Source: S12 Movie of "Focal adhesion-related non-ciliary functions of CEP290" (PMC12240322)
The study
CEP290 is a centrosomal and ciliary protein whose gene is mutated in human ciliopathies. The authors made Cep290 knockout lines with CRISPR/Cas9 in mIMCD3 cells (mouse kidney inner medullary collecting duct) and test what the protein does in proliferating cells that have no primary cilium.

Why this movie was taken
It is one of a set of three, covering wild type and two independent knockout lines; this one is knockout line KO1. The cell transiently expresses EB3-EGFP (green), a protein that tracks the plus ends of growing microtubules, so moving green foci report microtubule growth. Single panel, live confocal imaging (LSM900-Airyscan): each frame is an orthogonal projection of 5 planes 0.336 µm apart. There are 207 frames over about 10 min, about 2.9 s apart. The printed clock runs from about -4:47 to +5:10 min; the paper describes no treatment at time zero. Scale bar 5 µm.

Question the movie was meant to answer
How do growing microtubule ends move in a cell lacking Cep290, where in the cell and how fast?

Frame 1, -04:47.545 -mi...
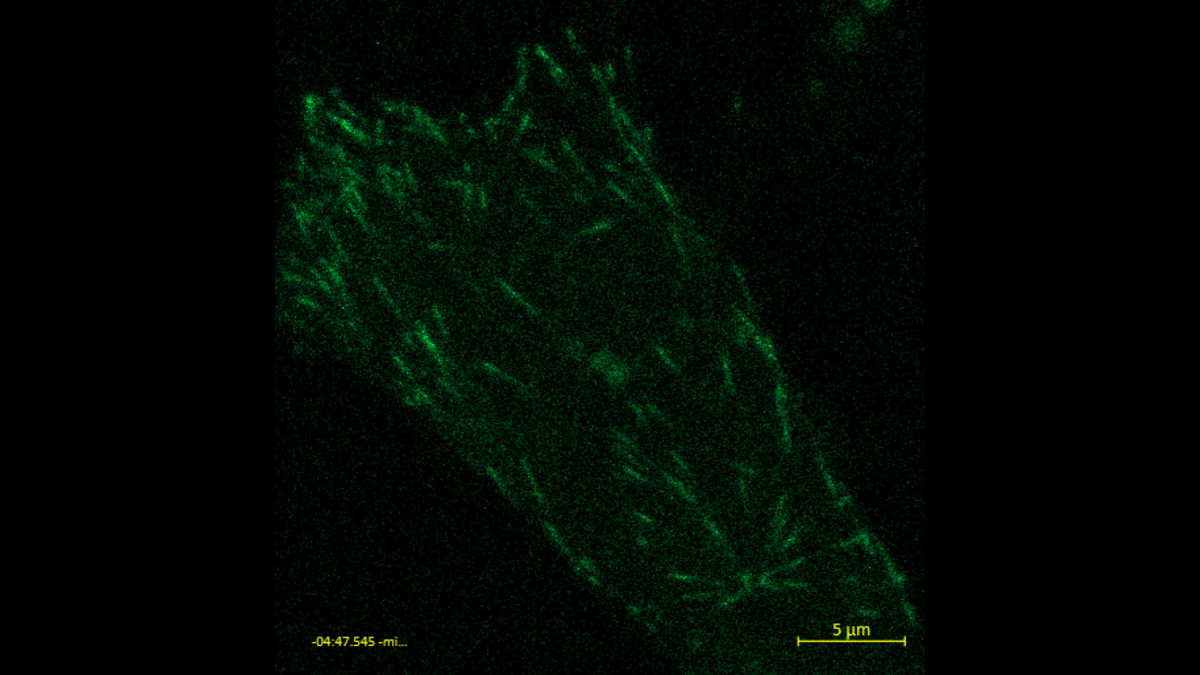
Each microtubule in this Cep290-null kidney duct cell grows by adding GTP-tubulin at its plus end, and EB3 binds the young lattice there and falls off as it matures. Every growing end therefore carries a short comet, while paused, shrinking and older microtubule stretches stay unlabelled. CEP290 resides at the centrosome and its satellites, as well as at the ciliary base, so the experiment asks whether, without a cilium, its loss alters where microtubules grow, in what direction and how fast.

The array is actively growing and has a clear organizing centre: streaks radiate from a focus near the narrower end of the cell, almost certainly the centrosome, so losing CEP290 has not abolished aster formation in this cell. Many other ends grow far from it. Streaks about 1–2.5 µm long run mostly along the cell's long axis, line both lateral margins and crowd the broad opposite end, some 25–30 µm away, which may be a leading edge. The sparser middle may reflect the nucleus, though no marker shows it.

A still image gives neither speed nor sure direction, and comets far from the centrosome could be on long centrosomal microtubules or ones nucleated elsewhere. Any knockout effect needs the wild-type movie.

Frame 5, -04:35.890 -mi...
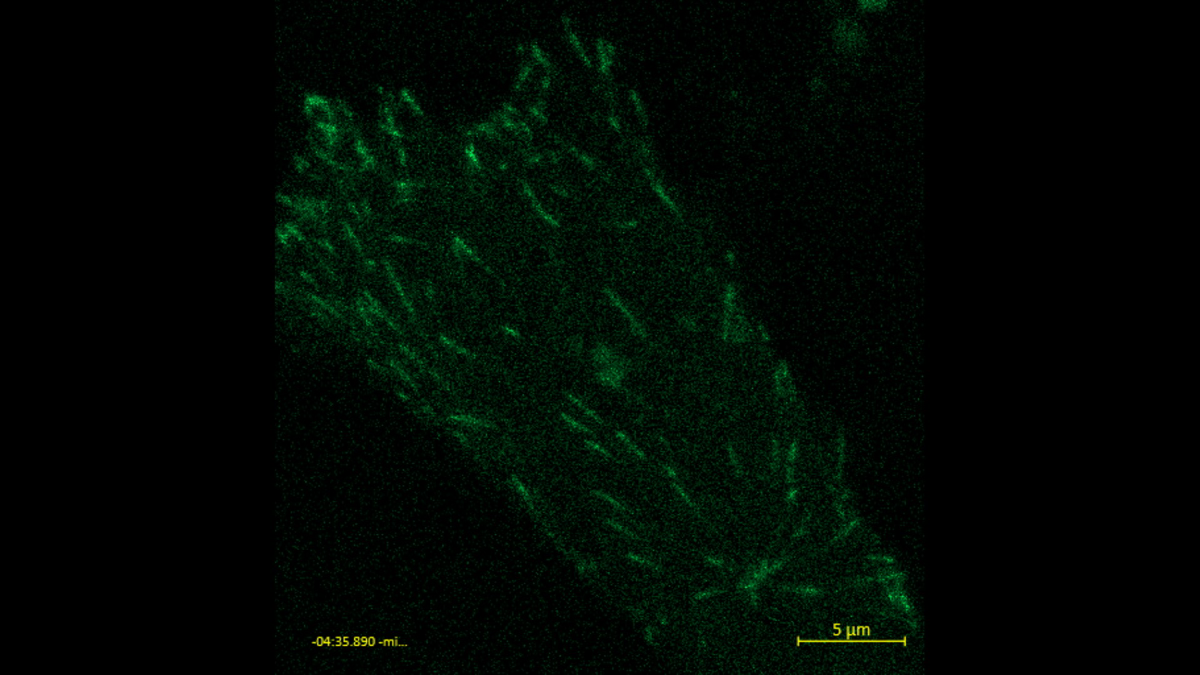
Most trackable plus ends are growing away from the centrosomal region and toward the broad end, so the long-axis microtubules here share a polarity. Two comets in the broad half advance about 2.7–3 µm in 11.7 s, and one nearer mid-cell about 3.5 µm, or roughly 0.23–0.3 µm/s (14–18 µm/min). This is a typical range for interphase mammalian microtubules, though three comets don't characterize the line.

Growth is not uniform. One end runs crosswise toward a lateral margin at about half that speed while its comet shortens, as expected when slower growth leaves a smaller EB3-binding cap. Two comets appear far from the aster, and one lengthens behind its advancing tip as it grows. These are probably rescues or non-centrosomal nucleations, although entry into the thin imaged slab is possible.

The aster persists, with comets still leaving it. Ends in the crowded broad margin overlap too much to follow, so whether they pause or shrink there remains open.

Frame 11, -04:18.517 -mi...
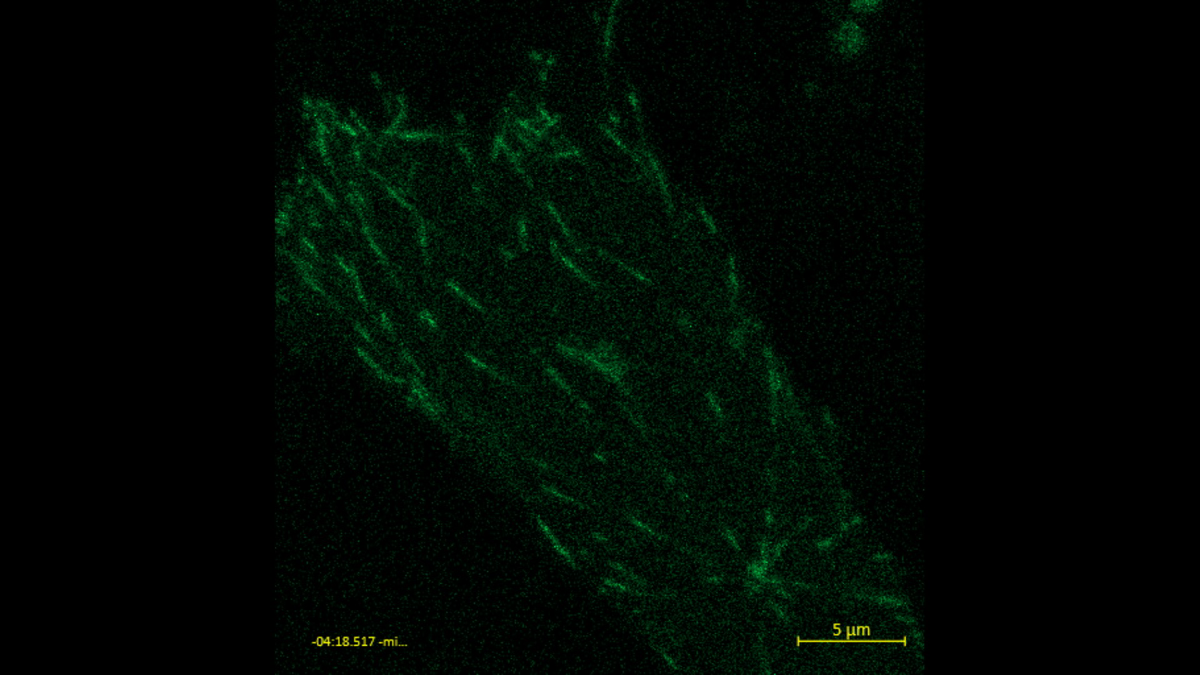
Plus ends are still growing outward from the aster toward the broad end, but individual ends change pace. One mid-cell end covers about 3.3 µm in 17.4 s (0.19 µm/s), slowly at first and faster in the last 6 s, while its comet grows from roughly 1 to 2 µm. A neighbour nearer the front averages about 0.29 µm/s, also speeding up. Faster tubulin addition outruns EB3-site maturation, supporting the earlier link between cap length and growth rate.

Arrival at the broad margin does not always stop growth. In the concave edge between two protrusions, an end apparently turns and runs along the margin at about 0.24 µm/s, probably steered by the cortex, although crossing microtubules could mimic a turn. Another comet enters a thin process that extends beyond the field.

The centrosome sends spokes toward both cell ends, so it keeps supporting growth. A diffuse mid-cell patch stays put and is therefore not a growing end.

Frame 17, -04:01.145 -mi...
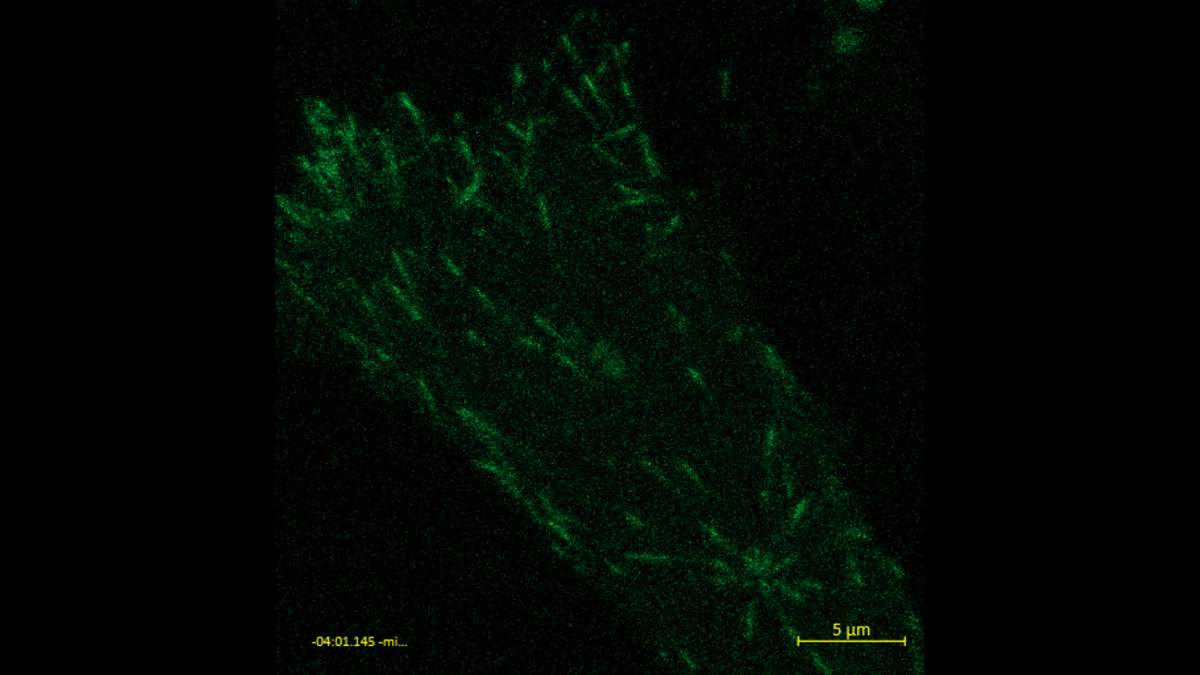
The same growth programme keeps feeding the front. Plus ends have entered the second protrusion since the first frames, and they now run nearly parallel within it. With the membrane unlabelled, they are filling lamella that was already reachable rather than reporting a new extension. One end grows straight toward the front edge at about 0.26 µm/s. A spoke leaving the centrosome sideways covers about 2 µm in 8.7 s, or 0.24 µm/s, so some ends add tubulin similarly fast near the aster and far from it.

Polarity is not uniform at the margin. Near the base of the second protrusion, one comet moves inward at roughly 0.2 µm/s, then curls sideways and meets an outgoing comet. It probably marks a microtubule bent back by the cortex, or one nucleated locally.

Several ends also run in file along one lateral margin, perhaps guided by the cortex or older microtubules. The centrosomal focus looks dimmer, but spokes persist, so this is not evidence of lost nucleation.

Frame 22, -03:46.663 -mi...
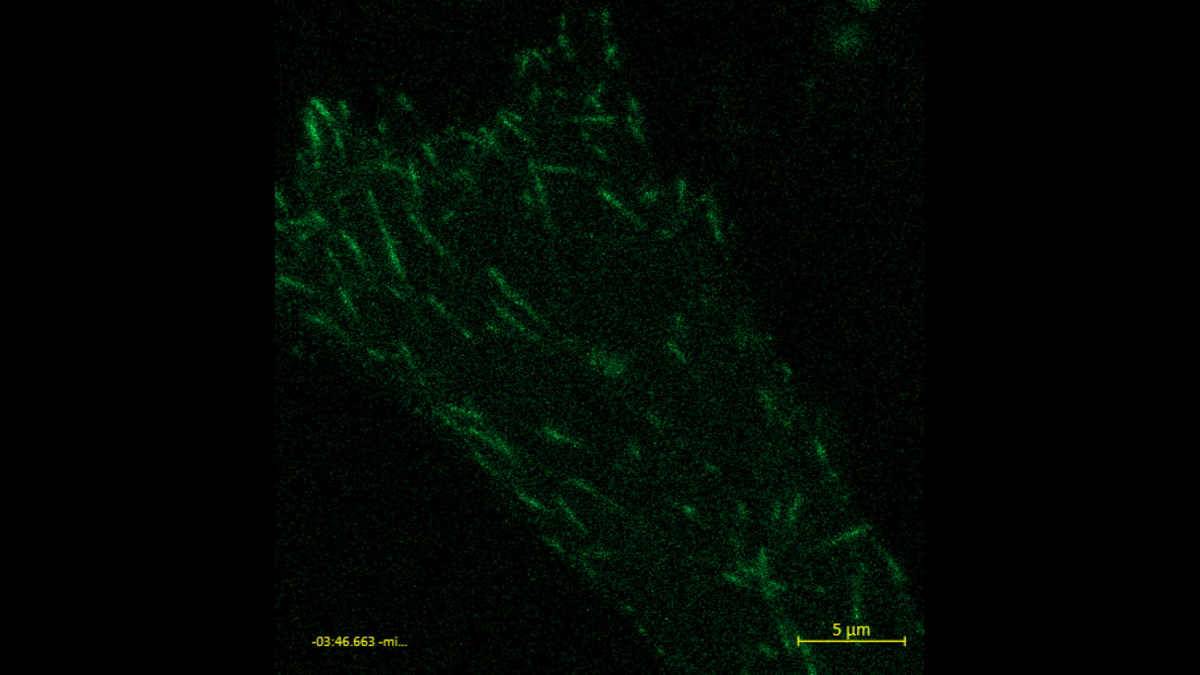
The centrosome keeps launching microtubules. At least six spokes surround it about 3–6 s into the interval, then fewer. The earlier dimming was therefore passing, and the focus probably brightens according to how many young ends are leaving at that moment. One spoke reaches the nearer lateral margin at roughly 0.3 µm/s. Ahead of it, an end that was already at the same point turns and runs along the margin toward the narrow end at about 0.14 µm/s. The two are separate microtubules, and the leading one seems to have been deflected by the cortex.

A mid-cell end advances about 3.0 µm in 14.5 s (0.21 µm/s) with little change of pace, so steady growth occurs alongside the speeding up noted before. Some front streaks now reach 3–4 µm, but two ends following one path can merge, so this need not mean faster growth.

The inward-curling end at the base of the second protrusion has continued crosswise for about 3–4 µm (0.2–0.26 µm/s). Another nearby runs the opposite way. The front thus contains a transverse, mixed-polarity set beside the outward array, from cortical bending or local nucleation.

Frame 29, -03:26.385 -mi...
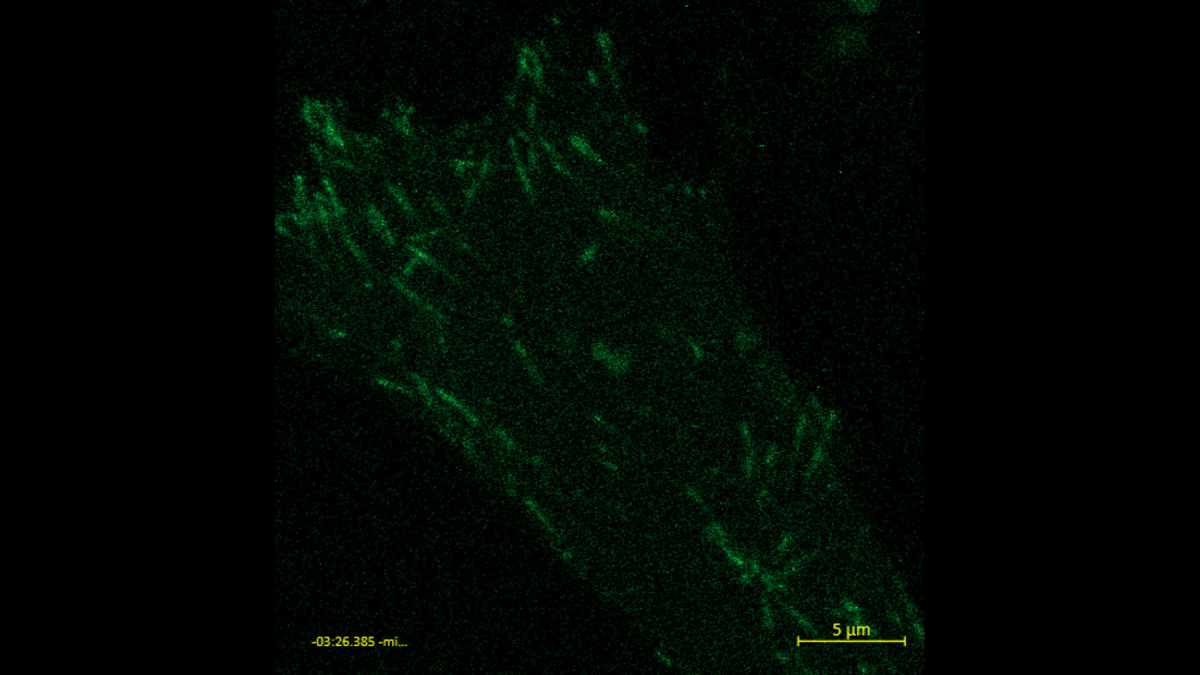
Some plus ends now show how growth runs out at the edge. One advances about 3 µm in 14.5 s (0.21 µm/s) to the edge between the two protrusions, then stays there for the last 6 s while its long comet becomes a short, irregular patch. Near the aster, the spoke that had reached the lateral margin also stops there, and its comet shrinks to a spot within about 9 s. Both ends have probably met the membrane, so slower tubulin addition lets the EB3-binding cap mature away. This partly answers the open question about the margin: some ends pause there, whereas an earlier one turned. Shrinkage would be invisible, because EB3 does not mark it.

A crosswise end below the second protrusion behaves differently. It grows at about 0.2 µm/s, nearly stops for two or three frames while crossing another comet and shortening by roughly half, then moves on by the end of the interval. Inside the cytoplasm, a pause need not end growth.

The centrosome meanwhile sends out a fan of ends toward the nearer lateral margin. One runs along that margin toward the broad end at about 0.2 µm/s, so the aster still supplies new growth without CEP290.

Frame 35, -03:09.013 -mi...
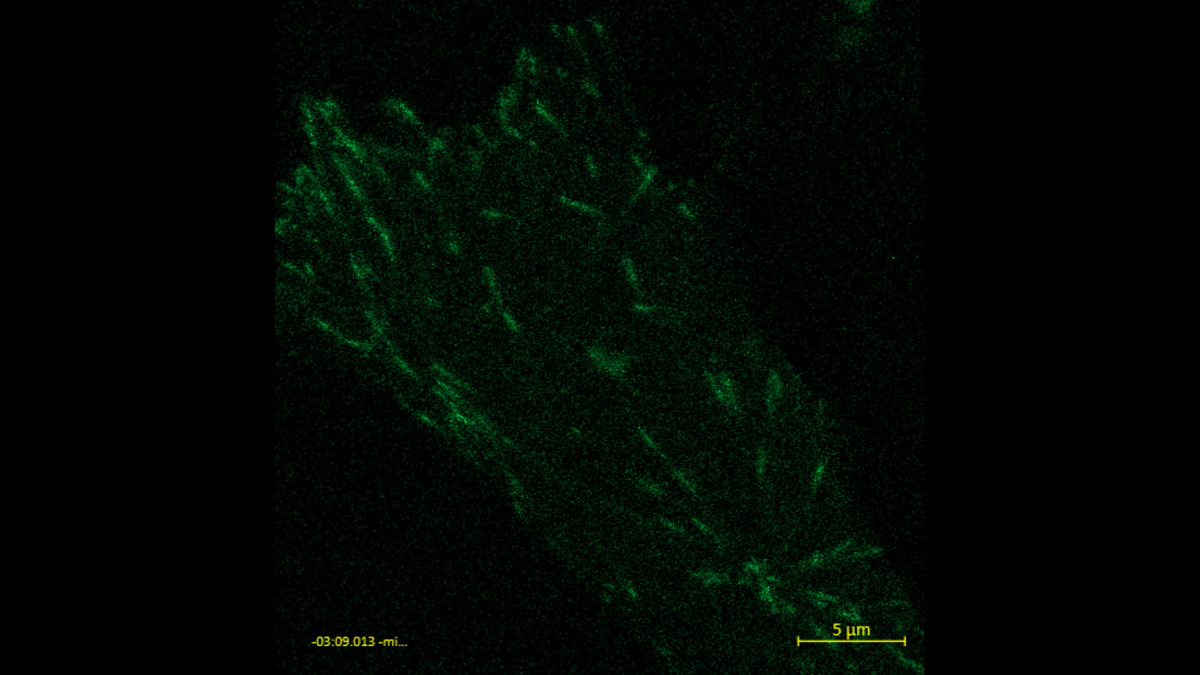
Plus ends growing on opposing courses now cross without stopping each other. Near the front's base, one end grows backward and sideways toward the lateral margin, covering about 3.2 µm in 14.5 s (0.22 µm/s), while another grows forward along that margin at about 0.27 µm/s. Their EB3 comets form a brief Y where the paths meet, then both continue, probably passing at different heights within the projected slab. This strengthens the case for mixed polarity here. The crosswise end that had hesitated also keeps going, adding almost 4 µm at about 0.22 µm/s, so its slowing was a pause and not the end of growth.

Elsewhere an oblique end crosses the inner front toward the opposite lateral margin at about 0.25 µm/s, while a mid-cell end manages only about 0.14 µm/s, with a second comet now close behind it. Shared paths suggest bundles or guidance by older microtubules, and also explain the long streaks along the margin.

The centrosome stays productive: one end on the mid-cell side of the aster advances at about 0.2 µm/s, and new spokes fan toward the nearer margin. The broad edge where an end paused carries an elongated comet again, from regrowth or a new arrival.

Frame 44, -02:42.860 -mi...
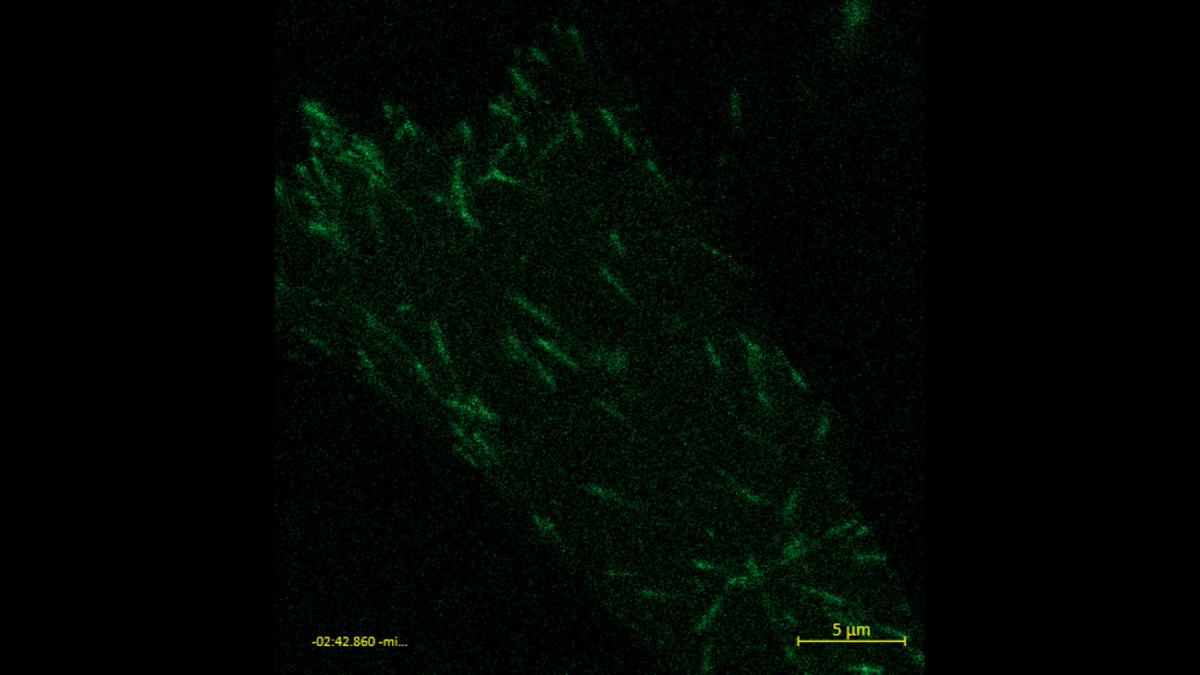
Mid-cell growth falters and is then renewed. Of the slow end and the follower behind it, the follower loses its EB3 comet within about 12–15 s, well short of the front edge. It probably paused or switched to shrinkage without meeting the membrane, although leaving the imaged slab would look the same. The leading comet fades at about the same time, but a comet brightens again at that spot within one or two frames and grows on at roughly 0.15 µm/s to the inner front. This is probably the same microtubule after a brief pause.

Fresh plus ends then fill the area. One can be followed, fairly confidently, from the aster side past the static patch for about 6.3 µm in 26 s (0.24 µm/s), and a neighbour covers about 2.5 µm in 9 s (0.29 µm/s). Sustained growth from the centrosomal side can therefore supply mid-cell without CEP290.

At the front, outgoing and oblique ends again overlap into a Y and a long compound streak, so these shapes need not be true branches. The aster now also sends spokes toward its other lateral margin. Beyond the apparent cell edge, one end advances at about 0.16 µm/s, in either an unseen thin process or a neighbouring cell.

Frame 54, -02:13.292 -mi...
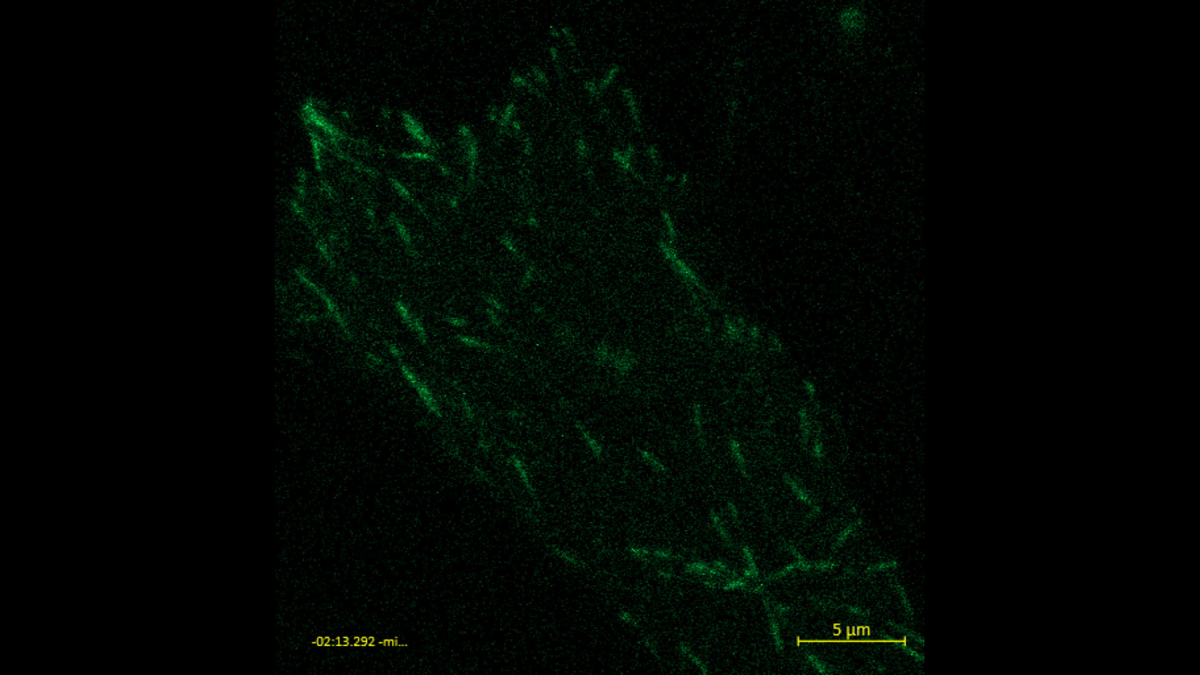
One microtubule now shows how long uninterrupted growth can last in this Cep290-null cell. Its plus end, already in mid-cell, grows about 7.6 µm in 29.6 s into the inner front. Its pace stays near 0.26 µm/s throughout, with no visible pause, so the losses seen earlier in mid-cell are not a general limit. A neighbour instead veers crosswise, slows and loses its EB3 comet, probably by pausing or shrinking, while a later end enters the same area at about 0.19 µm/s.

In the first protrusion, ends converge on the corner and their comets persist without passing it. Successive arrivals probably replace those that stall at the membrane. The transverse, mixed-polarity set at the inner front has thinned, suggesting it is transient.

The centrosome sends several ends in file toward one lateral margin. The combined streak lengthens too fast for one end, so it reflects shared paths. Along the opposite margin, an end seems to arrive obliquely and then follow the edge at roughly 0.2 µm/s.

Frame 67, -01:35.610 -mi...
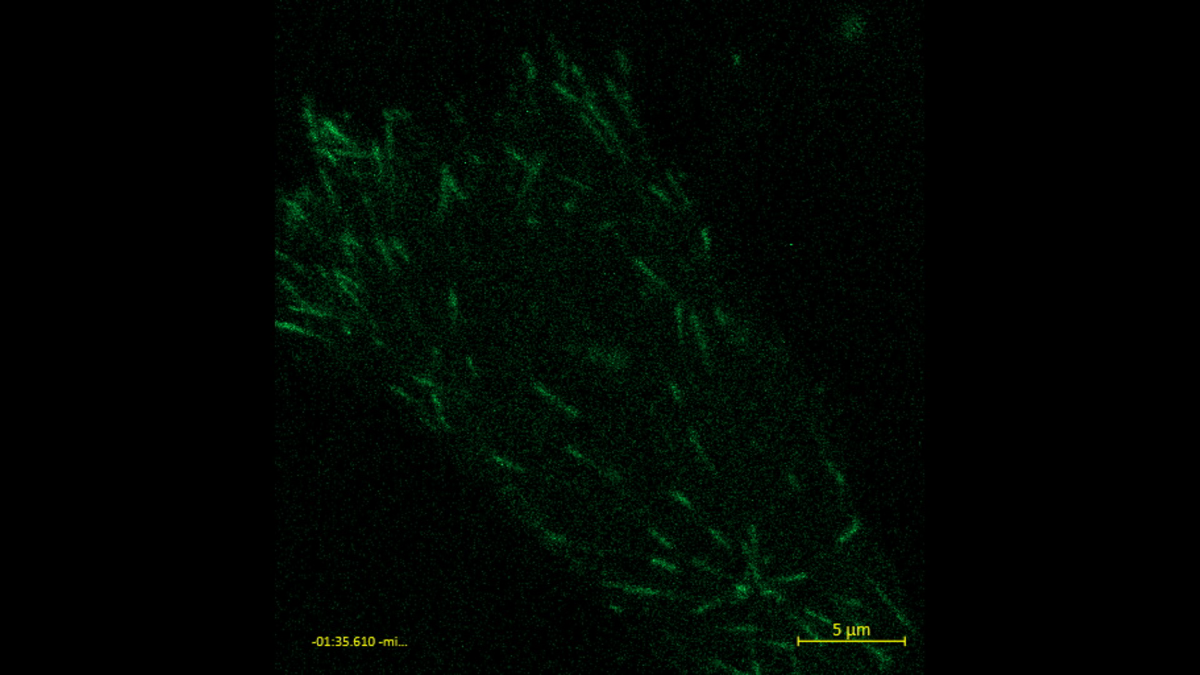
Plus ends are now accumulating at the lateral part of the front, beside the first protrusion. One grows from the inner front at about 0.2 µm/s into this crowd, where short comets point several ways. Ends that left in file along that margin have probably arrived together, with some deflected or started locally.

One microtubule grows against the array for much longer than any seen so far. Its plus end, already heading back from between mid-cell and the opposite margin, passes to one side of the centrosome and continues toward the narrow end. It covers about 6.5 µm in 35 s (0.19 µm/s). It does not radiate from the aster, so it was either nucleated elsewhere or had turned around before. Reversed polarity is therefore not confined to the front.

Crosswise growth has resumed inside the first protrusion. One end runs sideways toward the corner at roughly 0.3 µm/s, then its track disappears, and another transverse streak forms later. The earlier thinning was therefore a lull. Along the opposite margin, an end advances outward at up to about 0.27 µm/s and then seems to slow near the second protrusion, where several comets now run parallel. A slanted end in the inner front manages only about 0.12 µm/s.

The centrosome still sends spokes in nearly every direction, so supply has not fallen.

